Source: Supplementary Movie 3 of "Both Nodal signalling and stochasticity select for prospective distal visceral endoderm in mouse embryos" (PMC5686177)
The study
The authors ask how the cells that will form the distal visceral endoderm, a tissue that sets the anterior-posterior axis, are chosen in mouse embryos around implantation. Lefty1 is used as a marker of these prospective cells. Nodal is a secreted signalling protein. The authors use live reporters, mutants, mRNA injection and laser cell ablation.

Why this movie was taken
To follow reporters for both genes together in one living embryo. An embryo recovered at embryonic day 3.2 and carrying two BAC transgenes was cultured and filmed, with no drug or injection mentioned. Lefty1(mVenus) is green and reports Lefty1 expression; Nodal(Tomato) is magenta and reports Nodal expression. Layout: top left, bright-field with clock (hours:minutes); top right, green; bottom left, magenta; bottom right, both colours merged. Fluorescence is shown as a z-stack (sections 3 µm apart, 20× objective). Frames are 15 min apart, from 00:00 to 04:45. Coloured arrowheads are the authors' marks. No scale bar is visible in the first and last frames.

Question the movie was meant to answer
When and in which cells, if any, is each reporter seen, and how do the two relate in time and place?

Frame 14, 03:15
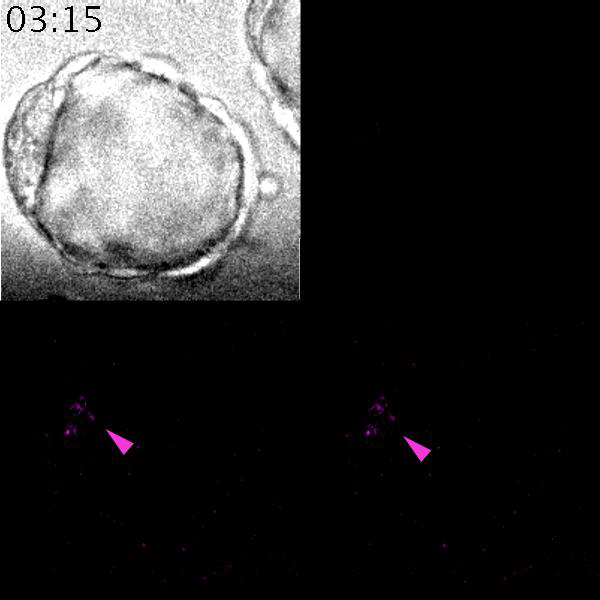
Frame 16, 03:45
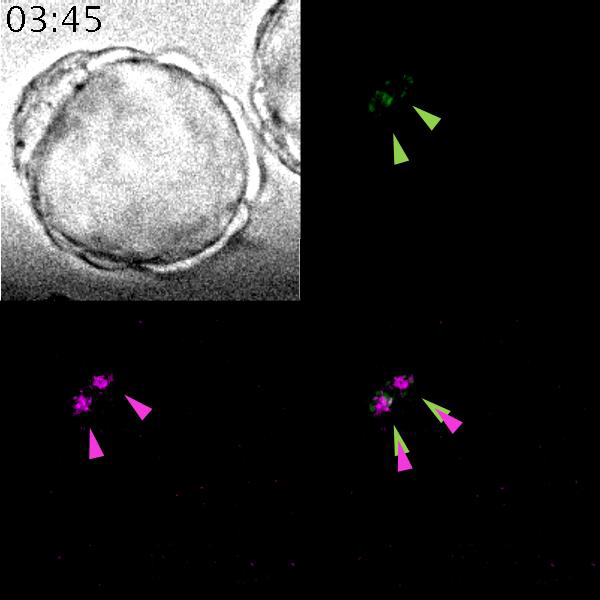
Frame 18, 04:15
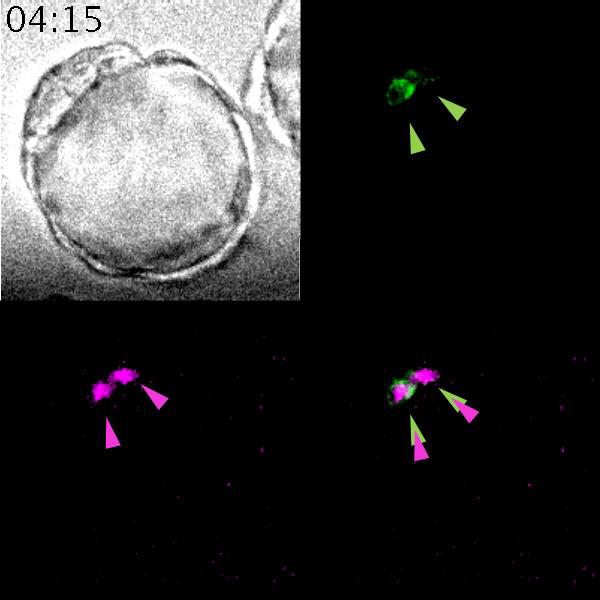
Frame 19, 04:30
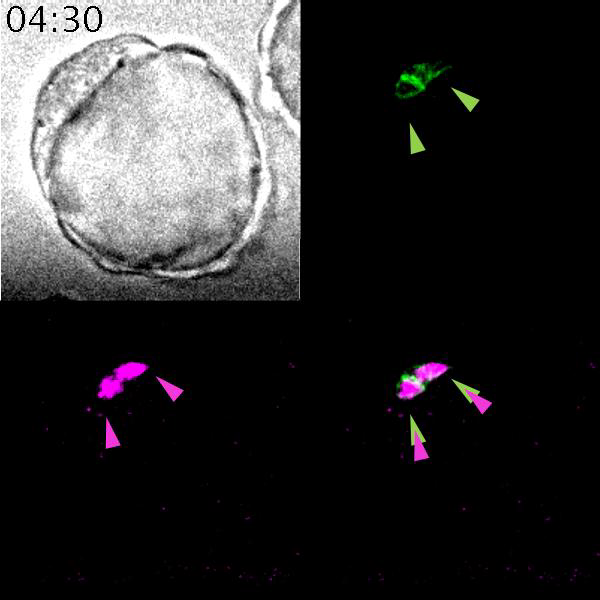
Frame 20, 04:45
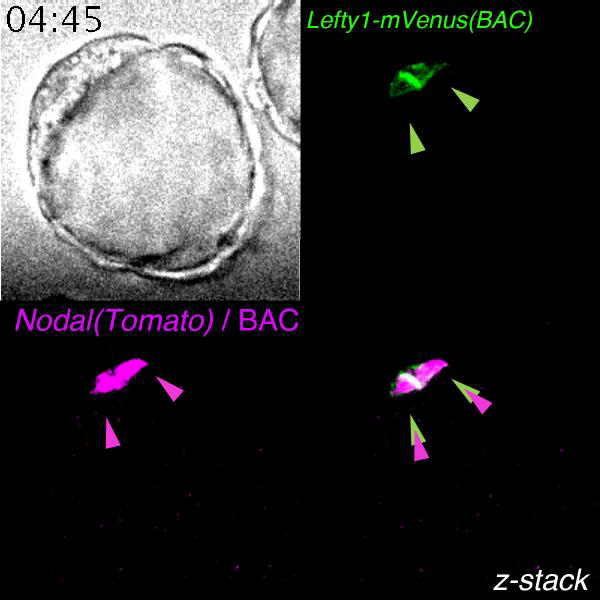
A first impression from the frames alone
Two neighbours activate Nodal and Lefty1 almost together while every other cell stays undetectable. Seen: Tomato gathers at one site by 03:00-03:15, resolves into two clumps by 03:30, and both brighten in parallel to near saturation by 04:30. mVenus then appears at these same two sites and nowhere else. Inference: onsets within about one frame of each other at touching sites would be unlikely if each cell switched on independently and rarely. The pair may be sisters sharing an inherited state or cell-cycle phase, or one cell may recruit the other through local Nodal. No division is seen. Established: Nodal can boost its own transcription, and Lefty1 restrains it over distance, which could allow a small cluster while limiting recruitment elsewhere.

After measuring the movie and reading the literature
Two touching embryo cells switch on Nodal together
In the one filmed embryo, two touching cells light up for Nodal within one 15-minute frame of each other and to similar strength, then both light up for Lefty1, one clearly before the other; the paper already reports this pair, and the movie cannot show why they switch on together.

What cannot be decided comes first. Whether the two cells are sisters, or one recruits the other, needs lineage tracking, ablation or many embryos. None is possible here: this is one pair in one embryo, and no other movie carries the Nodal reporter.

At about embryonic day 3.2 the mouse inner cell mass begins to express Nodal; soon a few cells express Lefty1, the antagonist that marks future distal visceral endoderm. Here a Tomato signal first rises above earlier noise at one site at 03:00 and is two clumps by 03:15. A deep gap and, later, two membrane outlines with a shared border show two cells. Their Tomato rises more than tenfold, the sums within about 40% of each other; which cell is ahead at 03:15 depends on how the cells are outlined. Saturation and merging make the last frames less informative.

Lefty1 is less parallel. Apart from a trace at the edge of detection at 03:00-03:15, mVenus is in the lower-left cell at 03:30 and in its partner at 03:45; the first leads about 2.5-11-fold until 04:15, depending on outline. The lead then shrinks to none or 1.6-fold at 04:30 and is about twofold at the end. The shared border cannot be divided between the cells. That no other cell is on is true only above a clipped background.

Adjacency alone is weak evidence of a link: in control injections about 6 of 13 non-identical pairs of injected and Lefty1-positive cells were neighbours. Synchrony is not addressed by that control. It could follow from the rapid spread of Nodal to all cells that the paper reports, although no spread is seen before this movie ends.

Sisterhood stays open. In Movie 4 one Lefty2 outline becomes two, but a septum-like line was already visible and the intensity jumps for one frame, so division is only a possible reading. Recruitment fits the injection and inhibitor results, yet no lag is measurable. Movie 1 starts with one cell.

The source states the observation: Fig. 3a's legend says Nodal began in two cells which both became Lefty1-positive, and its model (Figs 5e, 7c) already holds self-enhancement and inhibition. I found no per-cell curves or lineage test of the pair there, nor in the opened papers' passages. The pair is real and already published; its cause is untested.

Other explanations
1. Sisters with an inherited state, about 30%. For: similar Tomato rise. In Movie 4 (1 of 1 such event) one Lefty2 outline is marked as two adjoining from frame 63 (15:30). Against: the Movie 4 division is inferred from shape and is weak: a septum-like line already crosses the outline in frames 58-61, it is single again in 62, and total signal jumps 75,744 to 127,270 and falls back to about 78,000 in the next frame, so focus or rotation may explain it. There the signal preceded the split; here the cells are dark before 03:00. Unequal mVenus is not predicted by a fully shared state. No division is seen, but bright field would probably miss one.

2. Recruitment through local Nodal, about 20%. For: Nodal-injected cells gave Lefty1 in themselves (32%) or a neighbour (63%), n=19; Nodal expression was attenuated by SB431542 in 13/13 (Fig. 5c). Against: neither cell leads in Tomato consistently, and frame 14 changes leader with disc size. A lag under 15 min would be invisible.

3. Artefact (lobed cell, debris, splice), about 5%. Against: deep gap, two outlines, differing subcellular patterns, steady growth moving with the embryo.

The mVenus imbalance itself may be inflated by projection and by assigning the shared border to one cell.

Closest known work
Nearest: PMC5686177 (source, opened) reports this same pair; Nodal feedback, restriction by Lefty and random choice are its thesis. Left over: the unequal mVenus rise in the two cells, and the unanswered question whether they are sisters.
PMC4670986 (opened, passages): cites pre-implantation Lefty1/Cer1 cells and tests DVE formation in culture; no paired onset in passages read.
PMC4216468 (opened, passages): review; early Lefty1/Cer1 asymmetry in the blastocyst; no sister test in passages read.
PMC3353121: not in the open collection. PMC9417417: not opened; abstract start on cell cycle and primitive endoderm priming in ES cells.
Absence of a lineage test in print is not established; only open papers and seven of the ten searches were used.

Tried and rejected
One lobed cell: rejected. My earlier view that the 03:00 signal is mere noise: withdrawn after the box test. Lefty1 parallel in both cells: not supported before 04:30. A leading Nodal cell: not supported, leader changes with disc size. Movie 4 as a clean division: weakened by the septum in frames 58-61 and the signal jump. Division just before onset: none seen, test too weak to count. First lobe script failed; whole-panel sums include captions and arrowheads and were not used.

